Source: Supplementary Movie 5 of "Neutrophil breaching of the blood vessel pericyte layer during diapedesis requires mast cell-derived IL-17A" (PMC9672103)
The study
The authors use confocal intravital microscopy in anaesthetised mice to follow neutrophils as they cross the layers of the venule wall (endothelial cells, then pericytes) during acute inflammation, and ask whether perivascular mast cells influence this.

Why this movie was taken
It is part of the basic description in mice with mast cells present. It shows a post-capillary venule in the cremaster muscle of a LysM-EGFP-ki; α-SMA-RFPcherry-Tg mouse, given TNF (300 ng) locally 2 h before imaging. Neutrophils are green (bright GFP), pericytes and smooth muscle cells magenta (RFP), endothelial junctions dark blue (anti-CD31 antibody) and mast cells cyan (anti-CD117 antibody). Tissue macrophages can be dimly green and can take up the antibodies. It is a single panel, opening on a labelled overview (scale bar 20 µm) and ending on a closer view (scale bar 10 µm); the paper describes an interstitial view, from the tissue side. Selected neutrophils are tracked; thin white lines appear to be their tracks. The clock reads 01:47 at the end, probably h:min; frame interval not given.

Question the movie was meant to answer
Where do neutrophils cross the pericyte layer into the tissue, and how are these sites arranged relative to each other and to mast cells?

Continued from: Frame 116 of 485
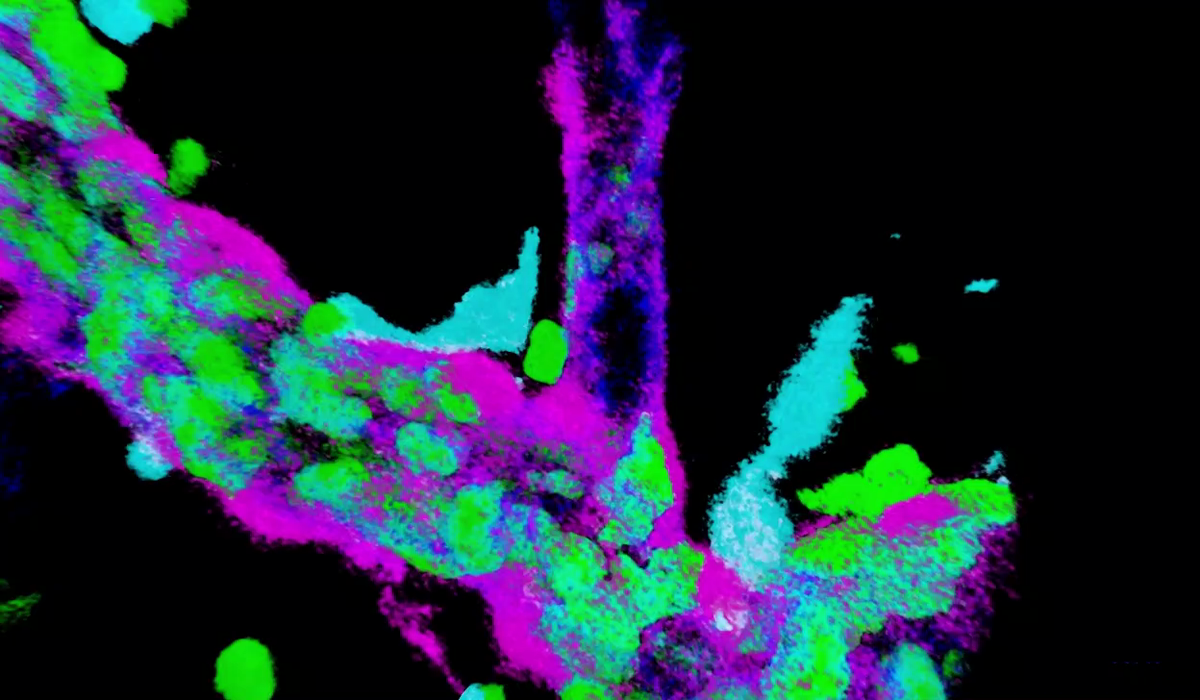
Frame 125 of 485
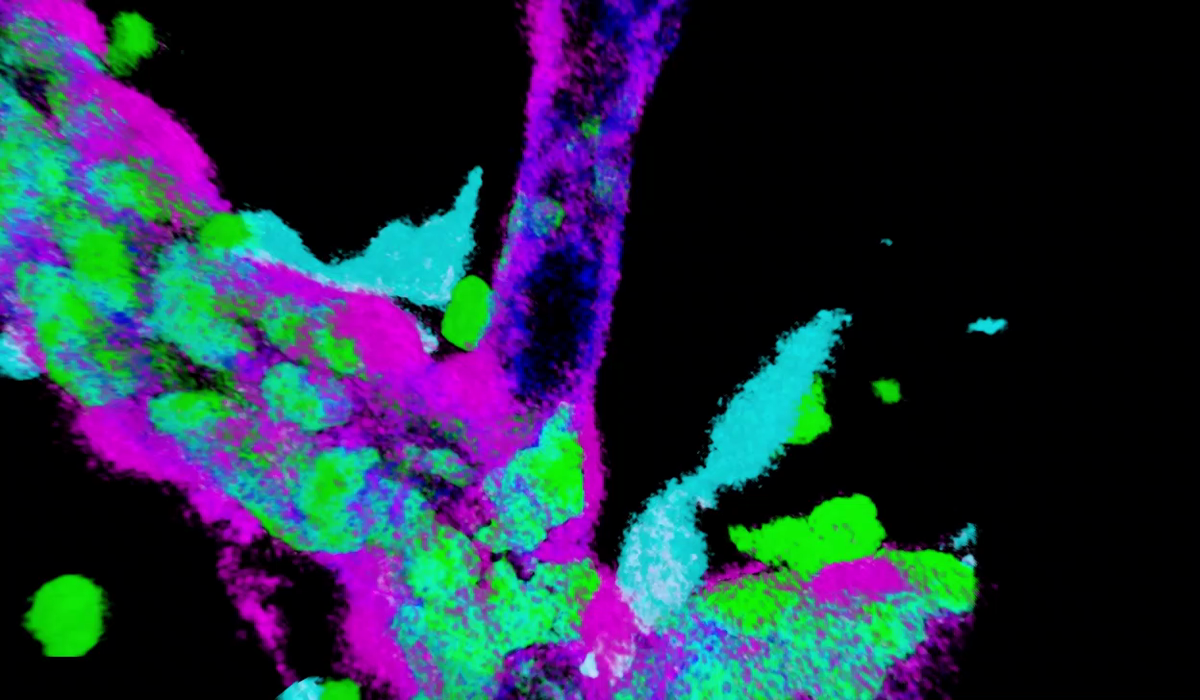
The neutrophils, pericytes and mast cells show no movement of their own. The view is still turning and closing in, so the neutrophil in the angle beside the side branch has not crawled toward the branch wall, although the gap between them looks narrower.

The turn does clarify one contact. The GFP-positive spot on the flank of the mast cell standing off the wall now projects further past the CD117-labelled edge. This favours a neutrophil lying against or just behind the mast cell over signal inside it. The neutrophils outside the α-SMA patch remain beyond the pericytes, but a clear gap separates them from the paler base, so they are near it rather than attached.

The side branch holds only a few small, faint GFP-positive bodies around its dark core, while the main venule is packed. Its endothelium probably captures fewer neutrophils, though the cutaway could have removed some. No crossing is seen.

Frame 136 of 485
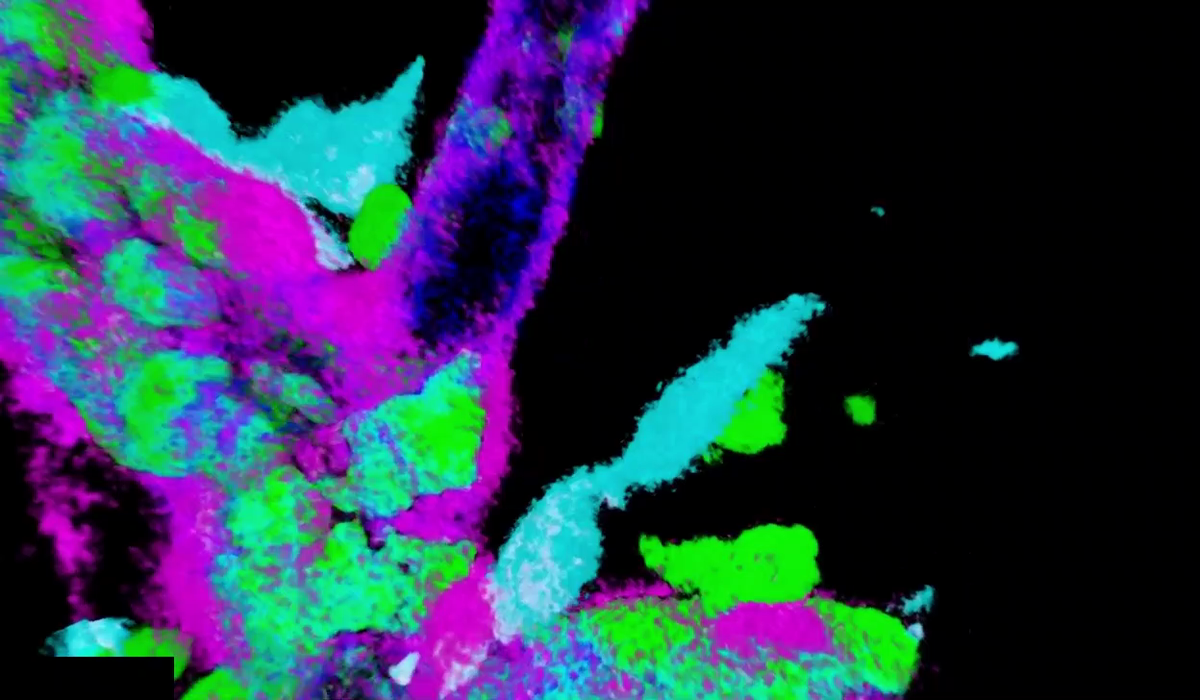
The neutrophils, pericytes and mast cells still show no movement of their own. The reconstruction is being turned and enlarged around the branch junction, so the tilt of the side branch and the loss of the rounded interstitial neutrophil from view are not biological events.

The turn exposes more of the GFP-bright body on the standing mast cell's flank. It is now a rounded cell projecting beyond the CD117 edge, which strengthens the reading of an interstitial neutrophil lying against or just behind the mast cell.

My earlier placing of all the neutrophils near the α-SMA patch outside the pericytes now looks too broad. One large neutrophil sits clearly on the tissue side, but a neighbour lies below a thin α-SMA line and may still be beneath the sheath. Neutrophils on both sides of the layer fit a local exit route, without showing passage.

A sliver of GFP also emerges along the side branch's far margin, probably a previously hidden neutrophil.

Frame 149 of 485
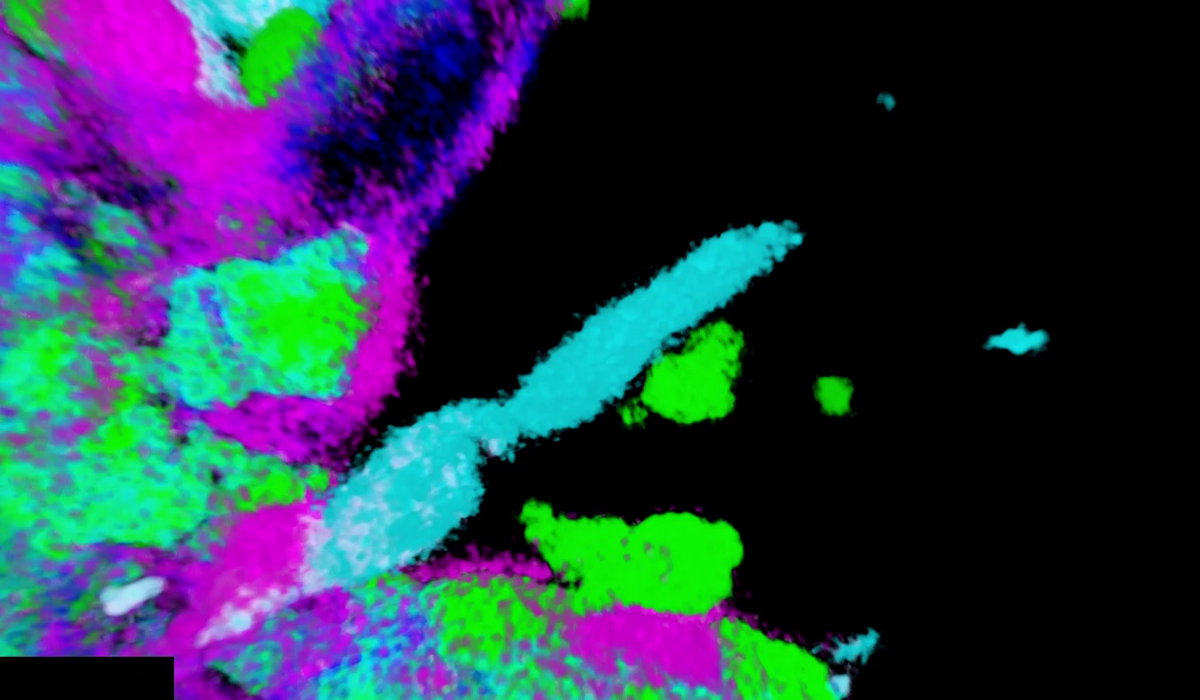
The neutrophils, pericytes and mast cells still show no movement of their own. The reconstruction keeps turning and enlarging, so the neutrophil beside the standing mast cell has not crawled out from behind it, although nearly all of its body is now exposed.

The turn weakens my earlier reading of close contact between these two cells. A thin dark gap now separates them along much of their facing edges, so the neutrophil probably lies behind the mast cell, touching it at one corner at most.

The paler base tapers onto the α-SMA-positive pericyte, and its speckles look like CD117 and RFP signals combined. That could mean close apposition to the pericyte, or autofluorescence in a macrophage. The narrow waist above it persists, so one cell or two remains open.

The large tissue-side neutrophil rests on the α-SMA patch with its narrow end lifted clear, which supports its position outside the pericytes. No crossing is seen.

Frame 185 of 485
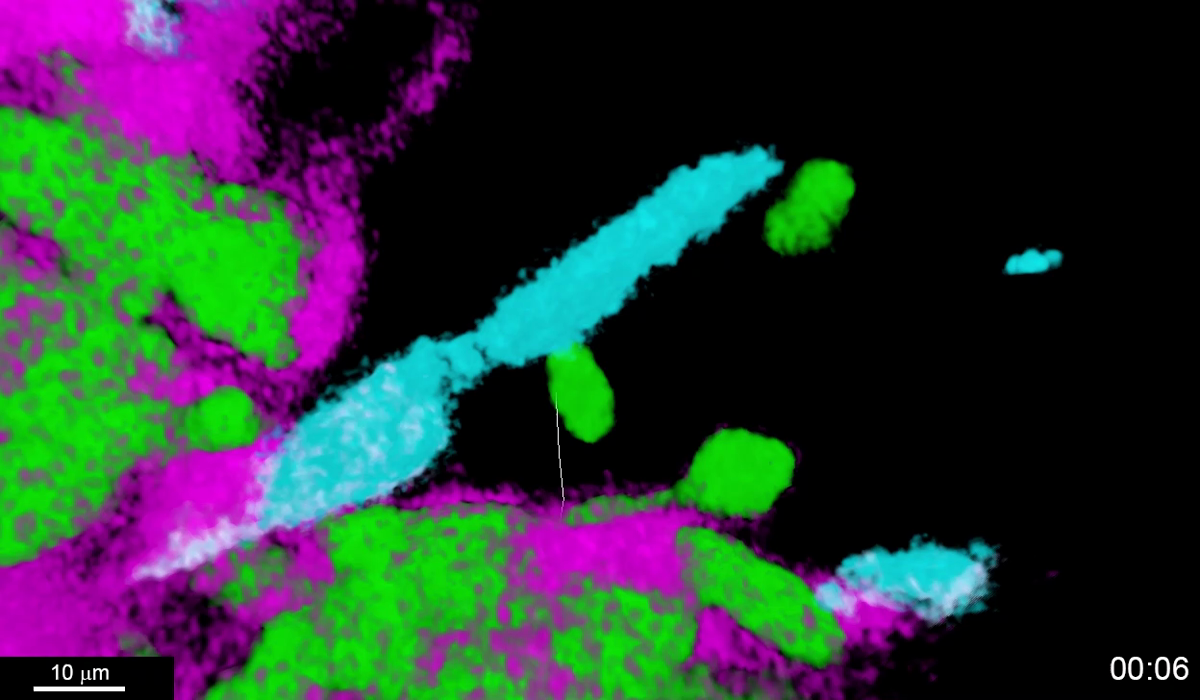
Time now runs, and neutrophils are moving through the tissue outside the venule; the cells hold one picture while the clock passes 00:01–00:03 and change only from 00:04. A tracked GFP-bright neutrophil leaves the pericyte surface and reaches the side of the standing mast cell. Allowing for tissue drift, it covers roughly 8–9 µm between 00:04 and 00:06, if the clock is h:min, a plausible speed for amoeboid crawling. Its track begins where the thin α-SMA line stops short, a break its body fills at first, so this is a strong candidate exit site, though the passage itself is not shown.

A second neutrophil stays at the wall; the single large body seen earlier probably held both cells. Its rounded body lies outside while a thin GFP-positive tail runs back to the same break in the α-SMA line, reaching it at 00:05. It is probably midway through the same or a neighbouring gap.

The neutrophil formerly on the mast cell's flank has apparently crawled past its tip, so that association was brief, while the mast cell barely changed. Chemoattractant guidance is possible but untested.

CD31 and vessel-associated CD117-channel signals vanished before motion began, a display change rather than shedding.

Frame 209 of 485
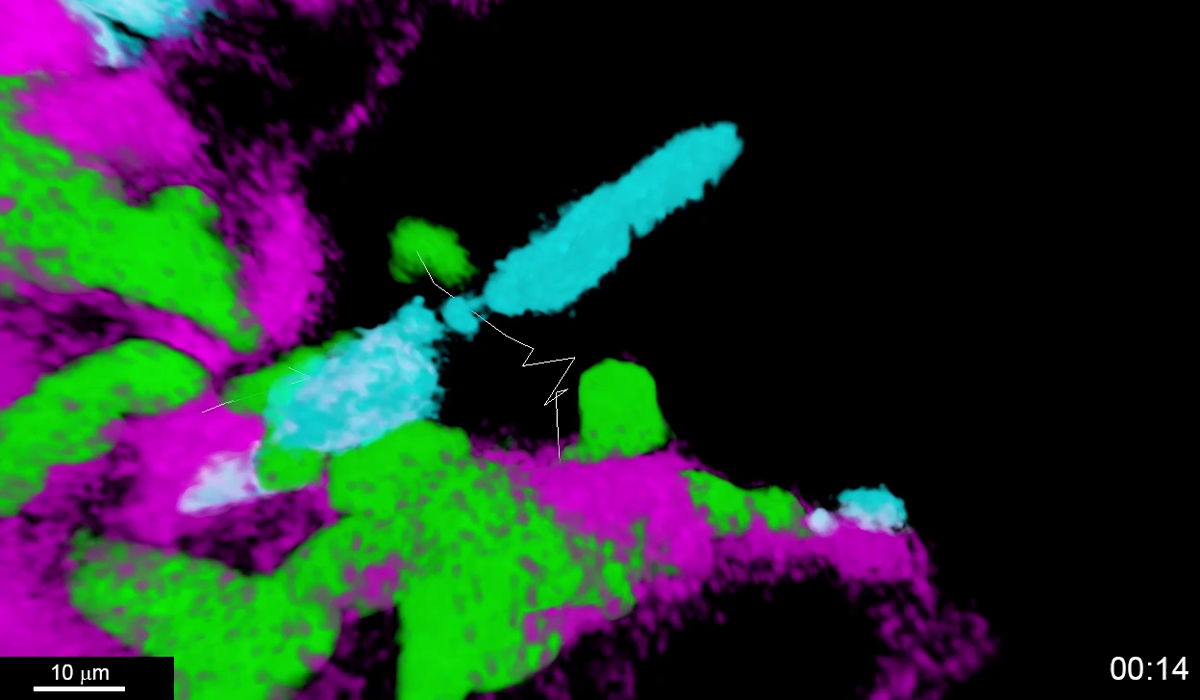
The neutrophil that left the pericyte surface now searches around the mast cell rather than heading straight into the tissue. It zigzags within a few micrometres of the mast cell's flank for about six minutes, fades as it passes behind it or deeper, and emerges beyond the narrow waist at 00:13. Frequent turning suggests it is not following a strong steady gradient here, though obstacles could also deflect it.

The neutrophil at the wall stays anchored. Its thin tail persists to 00:12 while its front reaches out and pulls back, then a rounded body stands closer to the first track's origin. Probably it recoiled toward its held tail, but a second neutrophil emerging there would look similar. Either reading keeps a shared exit plausible.

A second track starts on pericytes across the paler base, with a neutrophil now alongside, marking another candidate exit close to the mast cell.

The waist has a gap, favouring two cells, though slight tissue shift in depth or fading CD117 label could produce it.

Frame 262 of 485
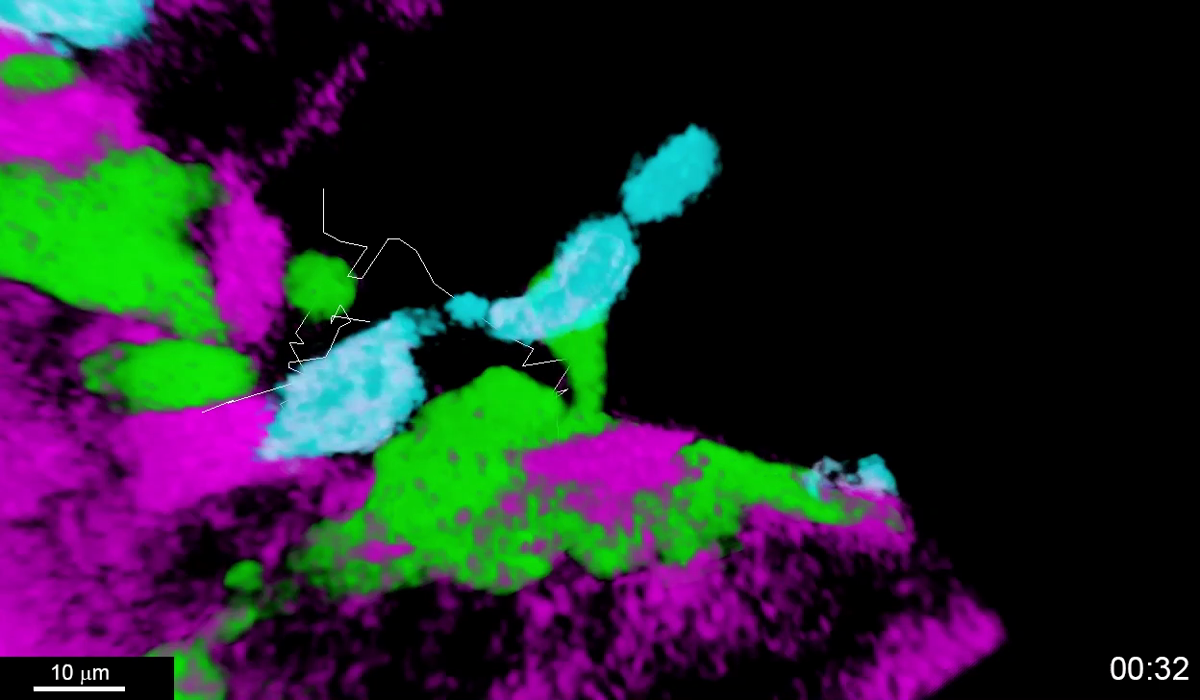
A second neutrophil now pushes out of the wall within a few micrometres of where the first left, allowing for tissue drift, which supports a shared exit. From 00:17 its body extends in two lobes; at 00:23 it bulges against the mast cell with a narrow tail at the wall. The tail is not held continuously: at 00:24 and 00:27 its tapered end stands about 3–5 µm clear, and between these times a strand again bridges wall and mast cell. By 00:28–00:29 GFP also emerges on the mast cell's far side. One cell may be stretching in and out of the imaged depth, or followers may be using the same gap; the strand thickens again by 00:32. Another neutrophil swells at the wall beside it.

A fainter neutrophil does get away. It appears just outside the pericytes next to the exit by 00:19, passes behind the stalk and moves off into open tissue by 00:26, covering nearly 30 µm.

The first tracked neutrophil moved past the paler base and left view after 00:23. The neutrophil on the second track rounds that base and emerges beyond it.

The mast cell bends, thins in its middle and turns pale and speckled near the neutrophil. Pushing, depth drift or signal overlap could explain this.

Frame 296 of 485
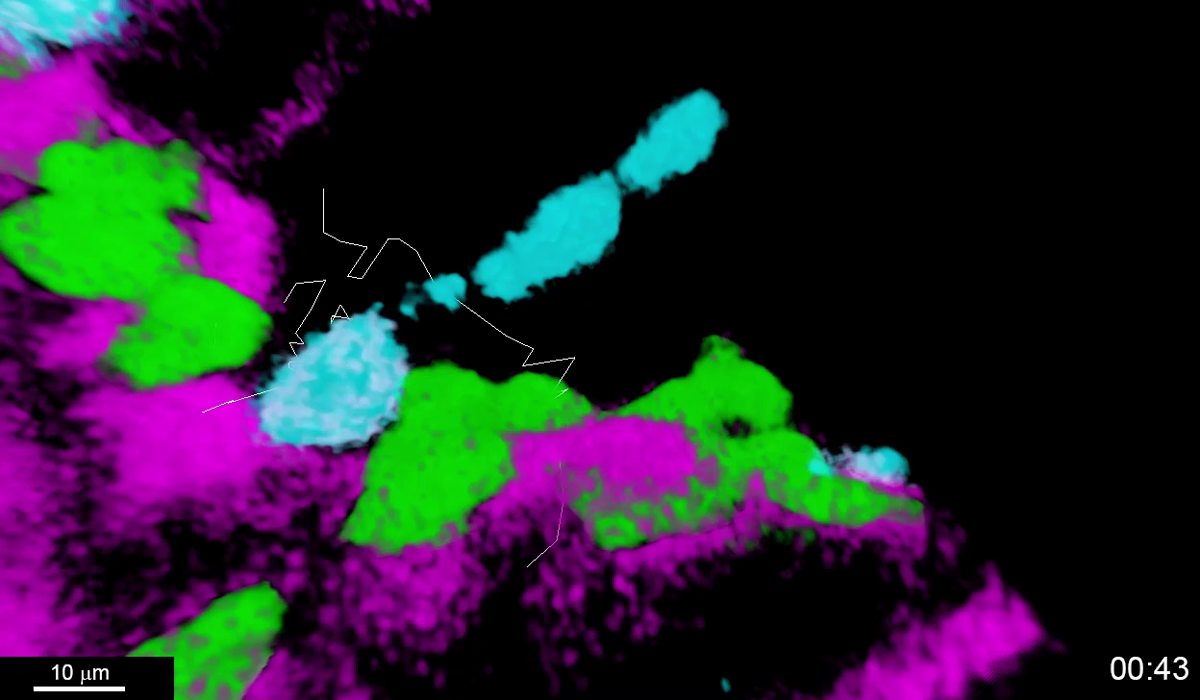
The bridging neutrophil lets go of the mast cell and draws back to the venule. At 00:34 its bulk is at the wall, with only a narrow tip at the mast cell; by 00:37 just low bumps remain at the shared exit. So reaching through a gap is not yet escape. In other cremaster venules, exiting neutrophils lengthen repeatedly before the rear comes free (PMC6456621), so this may be an unfinished exit; a follower replacing a cell lost in depth would look similar.

The mast cell's pale speckling goes within about a minute, at 00:35, while it is still bent; it straightens afterwards. That favours signal overlap over a response to contact. Its CD117 outline also parts at the thin middle, rejoins and parts again, as faint label near the display limit would, so it has not divided. The base stays speckled and its identity open.

From 00:37 a neutrophil probes outward about 15–20 µm along the same pericyte patch, enlarging by 00:43, perhaps the same cell shifted sideways. Below, GFP-bright bodies bulge and withdraw within minutes, probably beneath the pericytes. The track segment uncovered there is only the start of the first neutrophil's path, left behind as the wall shifted about 10 µm, and not a route still in use.

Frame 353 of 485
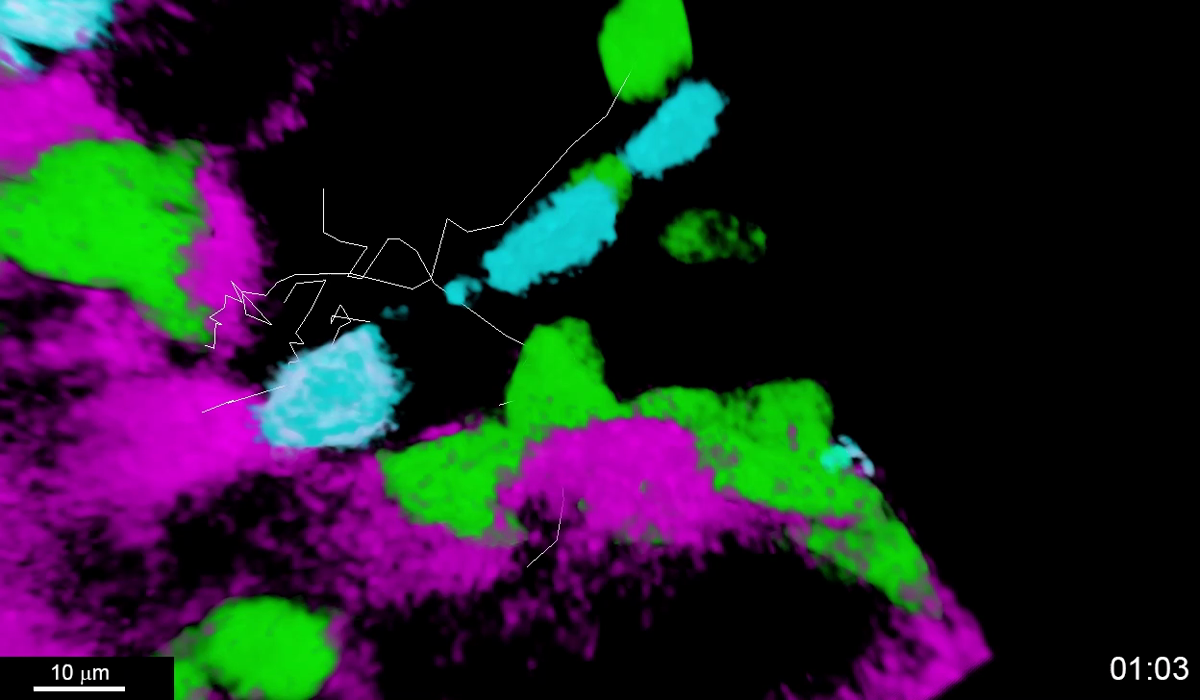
Neutrophils now leave the wall from more than one place. The cell probing along the pericyte patch lifts into an upright column at its far end at 00:51, more than 20 µm from the shared exit, and by 00:52 is a free, rounded neutrophil with no visible tail; it fades from view by 01:00. Because its GFP ran along the patch from the exit beforehand, it may have emerged there and crawled over the pericytes, or used another gap.

On the pericytes across the paler base, a third tracked neutrophil jitters within a few micrometres from about 00:46, starting about 7 µm from the second track's origin. After 00:53 it passes between the base and the mast cell, then follows the mast cell's flank beyond its far tip by 01:03, at roughly 5–6 µm/min. Slow searching followed by persistent crawling suggests release from the wall plus a guidance cue or tissue path, both untested.

The shared exit remains active. GFP bridges wall and mast cell at 00:59, and by 01:01 a neutrophil lies on the mast cell's near flank, probably from there, before moving off beside it. By 01:03 a new GFP-bright cone about 10 µm tall stands at the wall.

The mast cell turns speckled at 00:59 and recovers within minutes, favouring transient overlap over lasting change. Below the pericytes, large bodies appear and vanish too briefly to show supply to the exit.

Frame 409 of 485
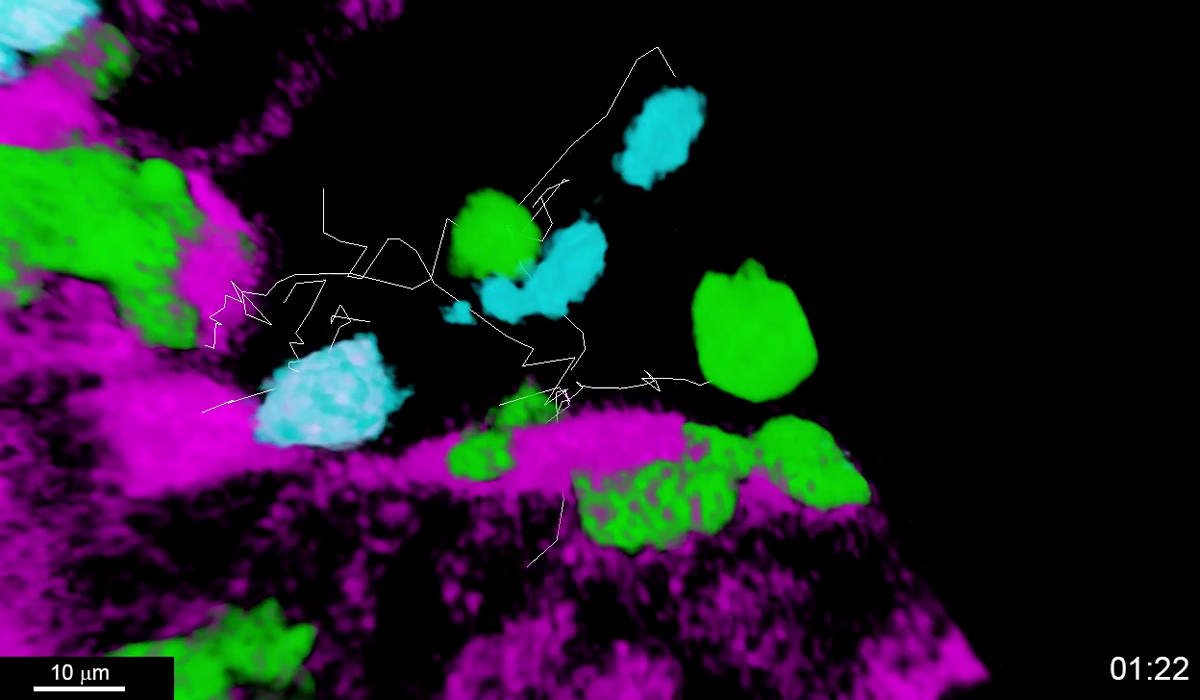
The shared exit now releases neutrophils one after another. By 01:06 the cone at the wall has stretched into a stalk touching the mast cell; by 01:08 a rounded neutrophil lies on the mast cell's far side, and its track runs back to the wall. This one appears to have broken free rather than recoiling. A low body left behind is evidently a second neutrophil: it domes outward by 01:12, flattens and crawls along the outside of the pericyte patch by 01:15, and lifts off near the patch's far end, standing clear by 01:19. By 01:22 it is over 20 µm from the exit. Both tracks begin within a few micrometres of the earlier exit point, and a small GFP-bright body is already emerging there again. A persistent pericyte gap, local guidance cues or both could explain this repeated use; in other cremaster venules, three neutrophils left one such exit within five minutes (PMC6456621).

The escaped neutrophil stays beside the mast cell for about 13 minutes while the second heads elsewhere, so the mast cell is not an obligatory destination. Its bend returns with the neutrophil close by, consistent with pushing.

One large neutrophil below the pericytes persists from 01:06, longer than the bodies seen there before; it could be queuing.

